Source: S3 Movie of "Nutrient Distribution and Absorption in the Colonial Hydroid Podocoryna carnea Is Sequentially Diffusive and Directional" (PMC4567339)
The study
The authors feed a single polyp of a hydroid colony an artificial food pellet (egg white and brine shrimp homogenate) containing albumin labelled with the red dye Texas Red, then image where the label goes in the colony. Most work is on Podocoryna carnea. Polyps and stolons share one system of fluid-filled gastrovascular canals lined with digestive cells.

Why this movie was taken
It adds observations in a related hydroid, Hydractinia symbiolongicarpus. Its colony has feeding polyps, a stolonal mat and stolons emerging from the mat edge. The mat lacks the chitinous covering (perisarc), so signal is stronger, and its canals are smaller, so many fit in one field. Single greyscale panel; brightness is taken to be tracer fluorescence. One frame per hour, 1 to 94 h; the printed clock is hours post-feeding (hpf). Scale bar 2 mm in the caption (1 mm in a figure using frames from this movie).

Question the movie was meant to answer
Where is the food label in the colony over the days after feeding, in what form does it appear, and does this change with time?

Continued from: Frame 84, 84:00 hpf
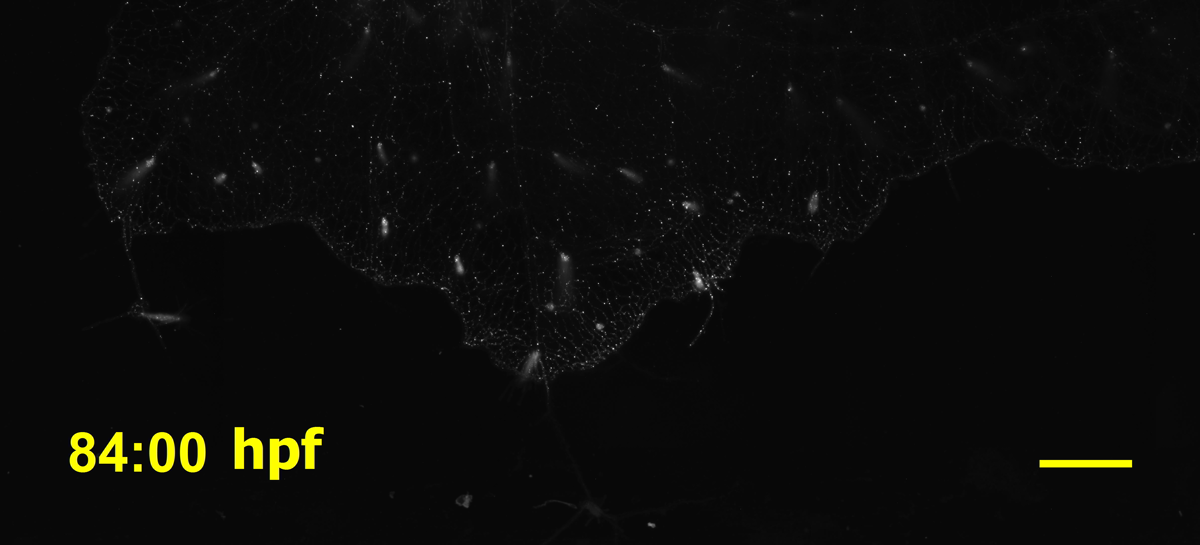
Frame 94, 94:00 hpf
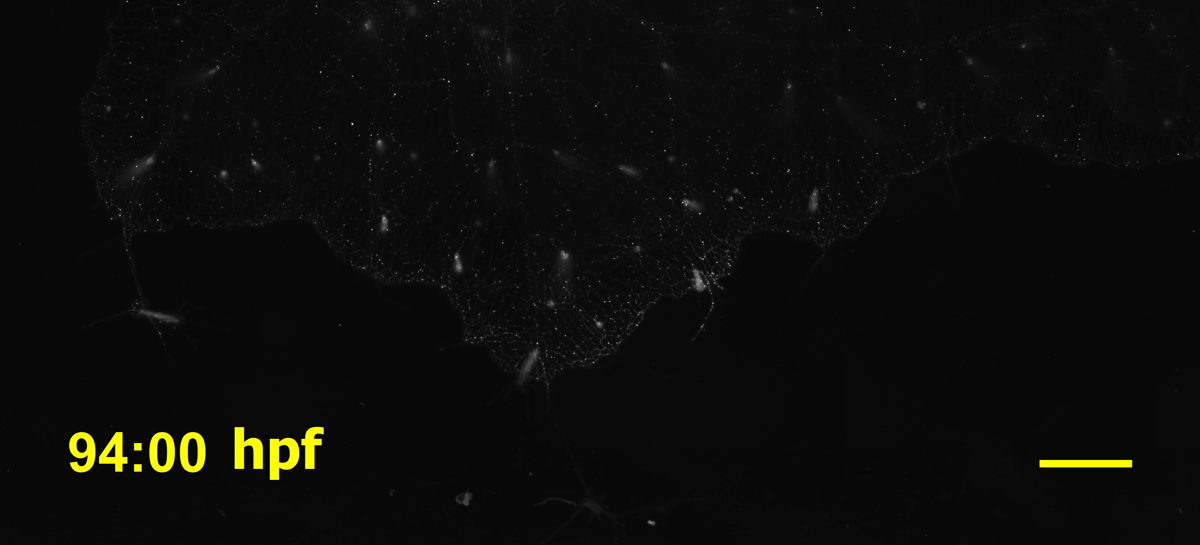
The colony ends the movie still slowly losing label, with no new delivery wave. Polyp bases, interior canals and the marginal mesh dim slightly, and the polyp on the outer stolon beside the lobe opposite the far mat fades further to a fairly even glow. Polyps still change posture, so the tissue is alive and the fading is not colony death. Slow digestion or export by lining cells is the likely cause: debris beside the colony hardly fades over these hours, which leaves little room for bleaching.

The central margin and the flank lobe keep the most label. The young stolon there still carries specks but has not lengthened measurably since about 80 h, and the mat edge beside it has stopped advancing, so growth has slowed, perhaps as food reserves run down. It has not stopped altogether: the probable young polyp beside the stolon still looks longer at 94 h, with a faint thin process near its free end that may be a first tentacle. The compact bud in the central lobe also remains brighter than its surroundings.

Over four days, label went from a diffuse glow in polyps near the source, through brief luminal strands and coarse canal beads, to fine, lasting deposits concentrated at the mat margin and finally at budding sites. That sequence fits repeated uptake and release by digestive cells, although the transfer between cells, and whether the label is still intact albumin, cannot be seen here.

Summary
A *Hydractinia* colony feeds as one body: polyps and mat share fluid-filled canals, so one polyp's meal can reach tissues up to about a centimetre away. At 1 h, label glowed mainly in polyp columns near the probable source. Neighbouring polyps gained label over 2-5 h, the large marginal one from its base up. From 8-14 h, coarse beads appeared along the canals as far as the margin, many holding their places for hours, while smooth luminal strands came and went. Label reached the far mat by 14-27 h, with polyps lighting base first, as source polyps dimmed. Fine specks then filled the mat and became dense in the margin by 36-48 h, while the mat edge advanced. Beads lined the first stretch of both outer stolons by 27-36 h, and one stolon polyp gained label around 48-52 h. A flank lobe grew a young stolon and a probable young polyp, and another probable bud formed in the central lobe from about 68 h. After 60 h labelled deposits elsewhere mostly faded in place. The sequence fits digestive cells engulfing food, then digesting or releasing some for uptake elsewhere, but the movie resolves neither cells nor transfer.

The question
Largely answered for place and time: label lies in source-region polyps at 1 h, in canals and many polyp bases at 14 h, throughout the mat and densely at its margin at 36 h, and mainly in the marginal mesh, flank lobe, buds and some polyps at 60-94 h, much dimmer. Its form changes from largely diffuse glow to coarse beads, then finer deposits, with brief strands at about 11, 12, 19 and 22 h. Close-up filming of the related *Podocoryna* shows the same forms: wall patches that persist, lumen streaks lasting seconds, and, by 10 h, both moving and stationary particles. Persistent positions therefore favour uptake by lining cells, but lodged fragments cannot be excluded. Hourly frames cannot show transfer or whether the albumin is intact. Passive fading is real: debris beside the colony loses about a third of its brightness by 14 h and about two thirds by 94 h. It does not explain everything, because from 72 to 94 h debris loses under a tenth while the central margin loses about 40%.

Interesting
1. The margin collects label while the interior loses it (27-48 h), and later the probable buds keep or gain label while their surroundings fade. Growing tissue may take up more food, or its canals and cells may simply be denser. The pattern is clear, its cause uncertain. Measure label per canal length, and compare growing with growth-arrested margins or with inert fluorescent beads.

2. Polyp bases keep label after their columns fade, often to 60 h or later. The base may be specialised for uptake or storage, or more tissue may overlap there when polyps contract. Retention is fairly certain, specialisation a guess. Section fed polyps and stain for digestive cells and lysosomes.

3. On one outer stolon, label stalled near the first branch from about 27 h, then appeared in the polyp at 47-48 h across a nearly bare stretch; the other stolon's distal polyp gained little. The jump suggests particles carried in canal fluid, and flow or local demand may steer late supply. The difference is clear but rests on one pair. Image flow within the stolons across many colonies, and photoconvert labelled protein in the mat to test whether its deposits supply the late gain.

